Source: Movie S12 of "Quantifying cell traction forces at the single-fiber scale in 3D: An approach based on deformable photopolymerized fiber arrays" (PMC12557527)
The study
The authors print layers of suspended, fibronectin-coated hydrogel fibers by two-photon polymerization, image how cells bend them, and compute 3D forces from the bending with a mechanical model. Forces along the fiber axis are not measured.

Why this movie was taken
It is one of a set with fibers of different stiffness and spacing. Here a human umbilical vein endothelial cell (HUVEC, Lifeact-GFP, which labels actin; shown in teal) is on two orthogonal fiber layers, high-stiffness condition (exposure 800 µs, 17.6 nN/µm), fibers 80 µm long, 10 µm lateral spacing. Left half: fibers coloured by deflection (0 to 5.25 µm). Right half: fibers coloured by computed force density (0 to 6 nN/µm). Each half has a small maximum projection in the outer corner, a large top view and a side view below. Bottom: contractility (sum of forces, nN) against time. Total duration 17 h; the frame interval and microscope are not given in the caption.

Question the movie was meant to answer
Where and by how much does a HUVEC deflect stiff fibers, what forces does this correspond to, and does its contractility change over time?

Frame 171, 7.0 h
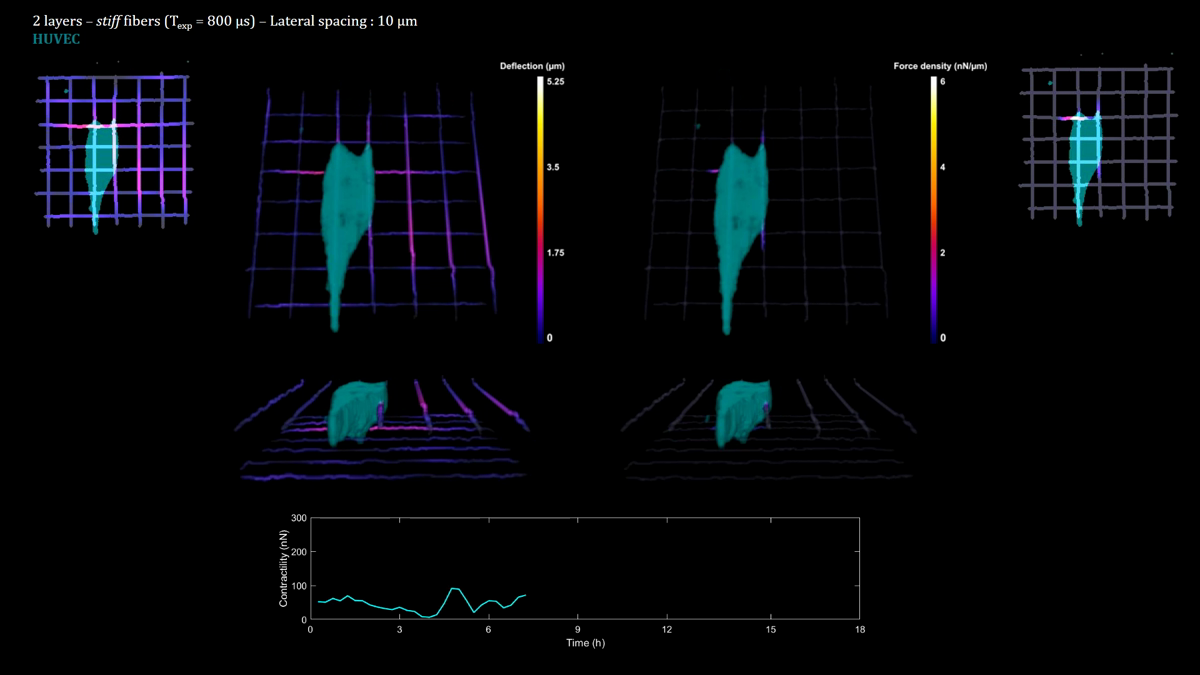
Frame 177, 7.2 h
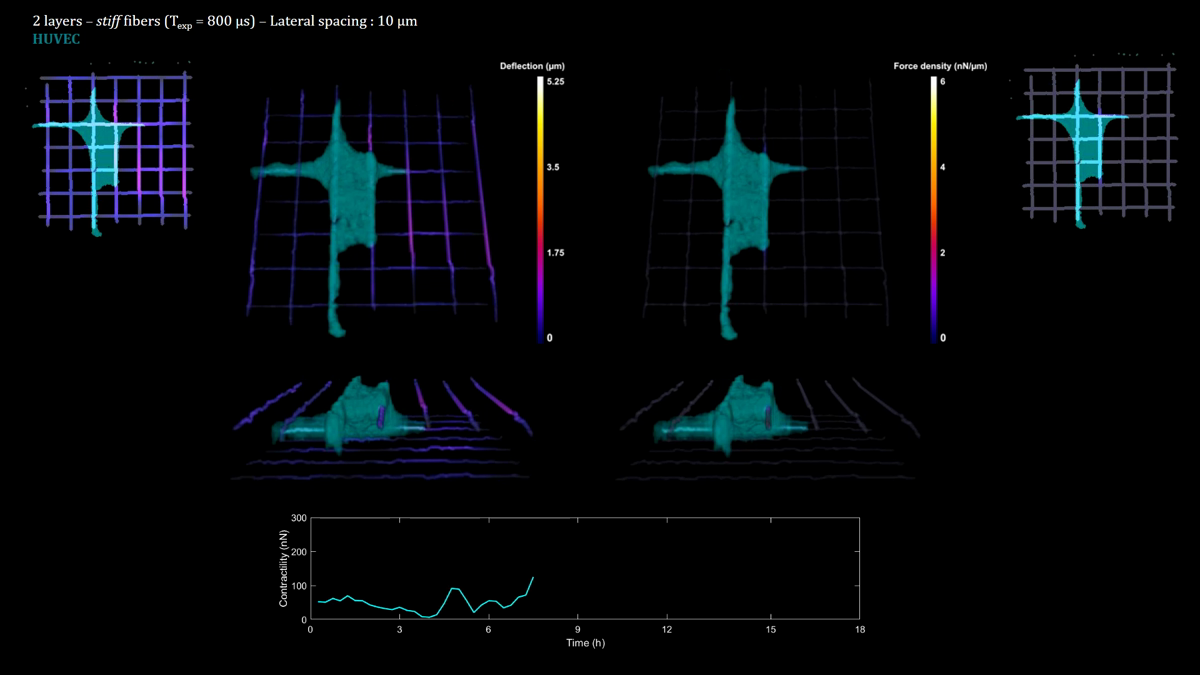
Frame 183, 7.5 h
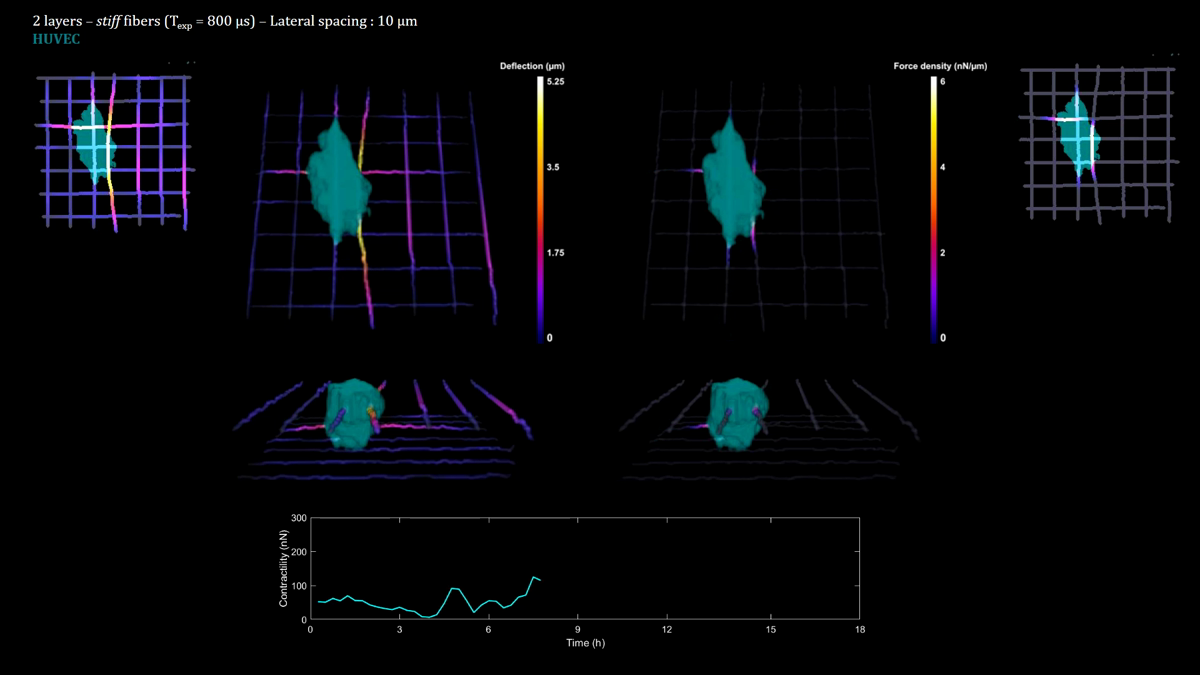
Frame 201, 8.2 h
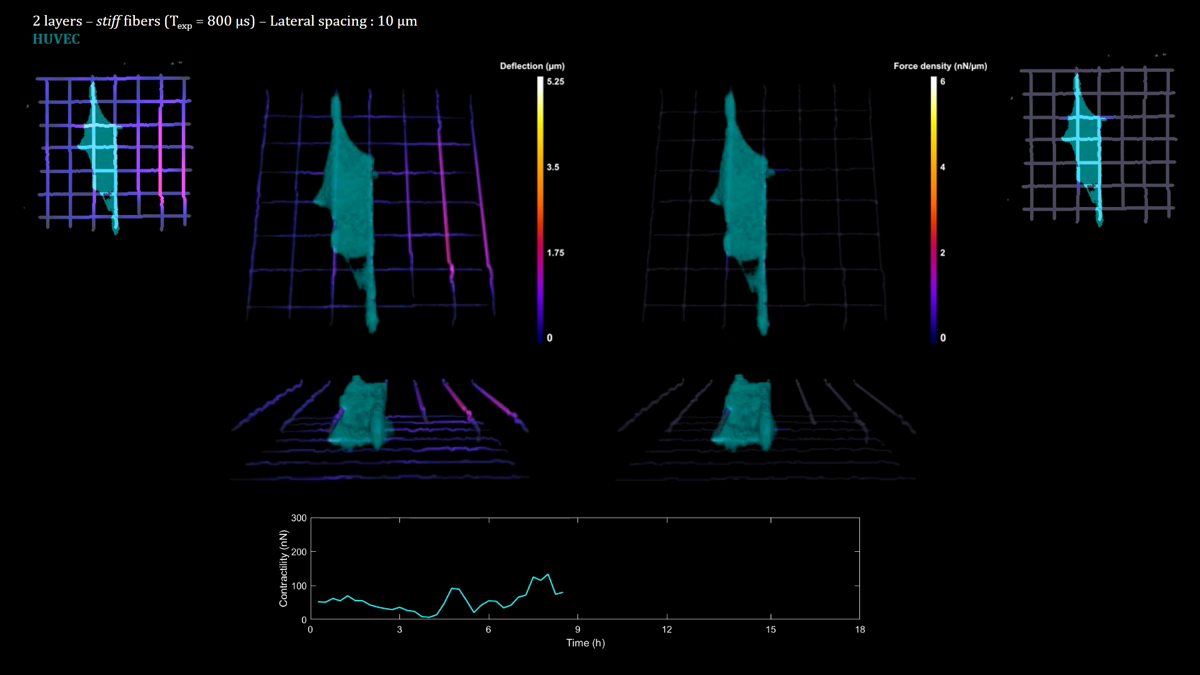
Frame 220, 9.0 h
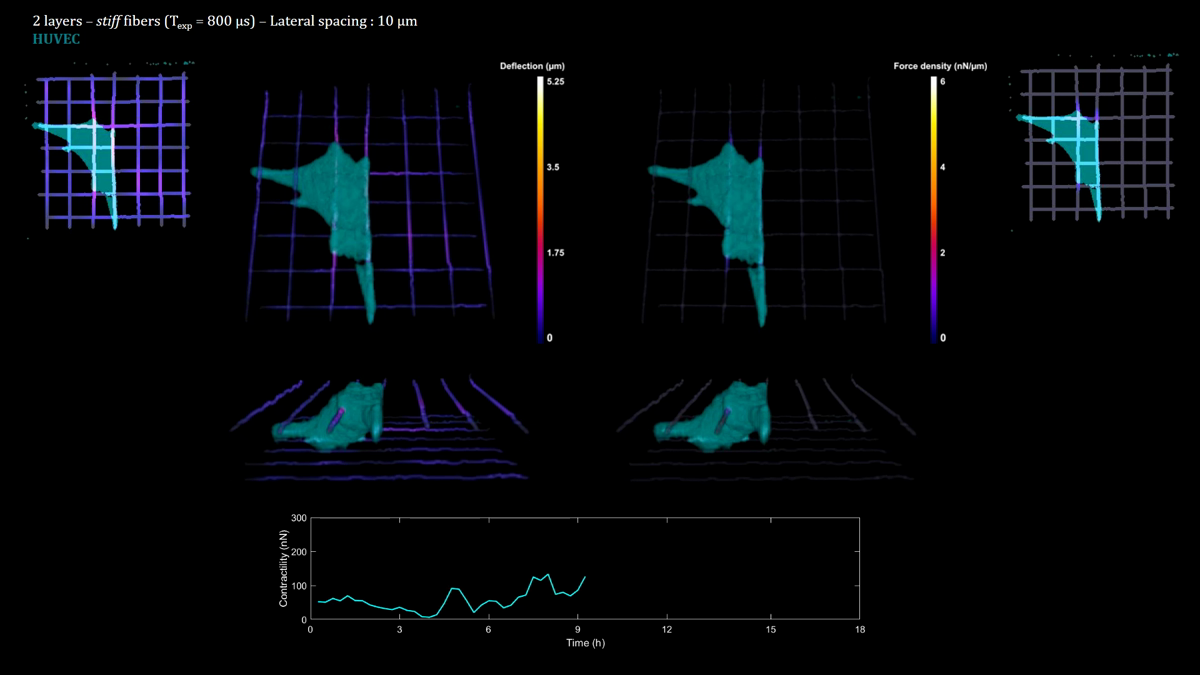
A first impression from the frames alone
Sideways pull surges as arms are withdrawn, while the most spread shapes pull weakly. Seen: cross-shaped or 60-70 µm long cells leave most fibers below about 1 nN/µm. The three strongest grips coincide with withdrawal of arms around a body that stays attached. Known: on flat substrates, traction often increases with spread area. Inference: central adhesions may hold a myosin pulse while distal ones release, concentrating load where fibers can bend. A geometric alternative matters: long arms lie along fibers and pull axially, so retraction may only turn invisible axial tension into visible transverse load without changing total tension.

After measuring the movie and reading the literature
One cell's strongest pulls coincide with arm withdrawal
In one blood-vessel cell the three biggest sideways pulls on the fibers came as it drew in its long arms, but none of five other single-cell movies showed this, and the method cannot see pull along the fibers.

In one HUVEC on stiff crossed fibers, the three largest sideways-force episodes coincide with withdrawal of arms. In five other single-cell movies (S7-S11), none of the six strongest frames falls in a large retraction, and force rose in only 9 of 26 large retractions against 29 of 38 large extensions. The claim therefore stays with this cell. S12 is the only listed HUVEC movie at this stiffness, so its own condition has no replicate here.

The printed contractility line cannot be read frame by frame. A centred three-point mean of the force maps reproduces it (r=0.965, against 0.824 unsmoothed). Read directly, the maps show one sharp spike at frame 183 between two low frames. Frames 183, 226 and 401 follow losses of 24-32% of fiber contact. Fiber shape confirms them without the model: at least one fiber bows 1.3-2.7 um, against a 95th percentile of 0.62 um on untouched fibers. Four of the six strongest frames lie in the ten large retractions, though one of these, 408, is already falling.

Several measurements oppose the wider reading. Force fell in 3 of the 10 retractions, two of them collapses at 5.25 and 6.25 h. After 13.6 h spread shapes hold a median near 142 nN (11 frames); compact shapes before 5.3 h hold about 29 nN (12 frames), the weakest. Contact does not predict force, nor does contact change predict force change in the same interval. Before the third withdrawal force rose for three hours without net contact loss, which meets part of the first reader's own refuter.

The cause is untested. Nothing labels myosin or adhesions, 15 min sampling cannot order events, and residual vectors for this cell are not available. The likeliest account is ordinary contraction, seen by a method blind to pull along fibers. The authors say axial force is missed and probably substantial, and in another HUVEC show bursts with imbalance up to 65% of measured contractility. Constant tension revealed by geometry alone fits poorly, because similar shapes carry different loads at different times. Chance alignment in one cell remains a serious rival.

Stronger pulling during active retraction is already described for endothelial sprouts in gel, and Rho and myosin activity in HUVEC retractions is known. What is left as new is one unrepeated case on separate fibers. Fig. 4 and Fig. N3.1 were viewed and plot no force against withdrawal; SI Figs. S9 and S10 were not opened. Un-smoothed force and residuals are needed before shape and force are compared.

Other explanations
1. Chance alignment of a few events in one cell, about 0.20. For: found post hoc; 0 of 5 repeats; 9 of 26 retractions elsewhere show rising force; the third surge was building beforehand. Against: none of 68 circular shifts matches it within S12.
2. New myosin pulse with the body holding while arms let go (first reader's inference), about 0.15 as main cause. For: surges last 1-3 time points; retraction-linked contraction is known. Against: no marker, 15 min sampling, no repeat.
3. Purely geometric unmasking at constant tension, about 0.10. For: axial force is invisible by design. Against: compact shapes carry about 29 nN early (12 frames) and about 117-149 nN late (3 and 1 frames), although the late ones follow surges.
4. Reconstruction or segmentation artefact: unlikely as the whole cause, because fibers bow above noise. It may still affect magnitudes: force is confined to the cell-fiber overlap and untouched fibers also show deflection colour.
5. Force follows spread area: not supported over time in S12, though supported in part in S8, S9 and S11 (contact vs force rho 0.53, 0.36, 0.50) and, across cells, by the paper.

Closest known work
Nearest opened: PMC6946139. Endothelial sprouts in 3D matrix, imaged every 4 s: a main protrusion retraction comes with rising matrix displacement, read by the authors as increased contractile force; passive retraction under cytochalasin D lowers displacement. Same: active retraction with stronger pulling. Differs: local displacement in a gel. Left as new: one cell with whole-cell sideways force on separate fibers, not repeated.
PMC8942371 (opened): fibrosarcoma cells on flat gel; high RhoA-GTP precedes retraction, Rac1-GTP peaks at maximal retraction speed and precedes traction changes. Differs: local edge events on 2D.
PMC11378911 (opened): HUVECs; Rho is active in retractions and myosin 2 follows with a delay. Differs: minute-scale; no fiber force in the passages read.
PMC7374753 (opened): fibroblasts pull neighbouring suspended fibers through growing lateral protrusions. Differs: growth, not withdrawal.
PMC2581916 and PMC4749947: search listing only, not opened.
Source PMC12557527 (opened): bursts and axial underestimation.

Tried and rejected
Printed curve at face value: rejected; it behaves as a 3-point mean, and the 3-point window also fits best in 4 of 5 other movies (S10 the exception). Monotonic force-contact relation in S12: not found. Same-interval change against change: rho -0.08, p=0.62, so the link rests on a few large events. Colour artefact: rejected by geometric bow. Repeat in S7-S11: not found. The 5.0 h episode is ambiguous: force began rising during extension (frame 111) and peaked at frame 117 with contact 900->720, exactly at the 20% threshold and not counted as a retraction. Which came first at frames 183 and 226: not resolvable at this sampling.

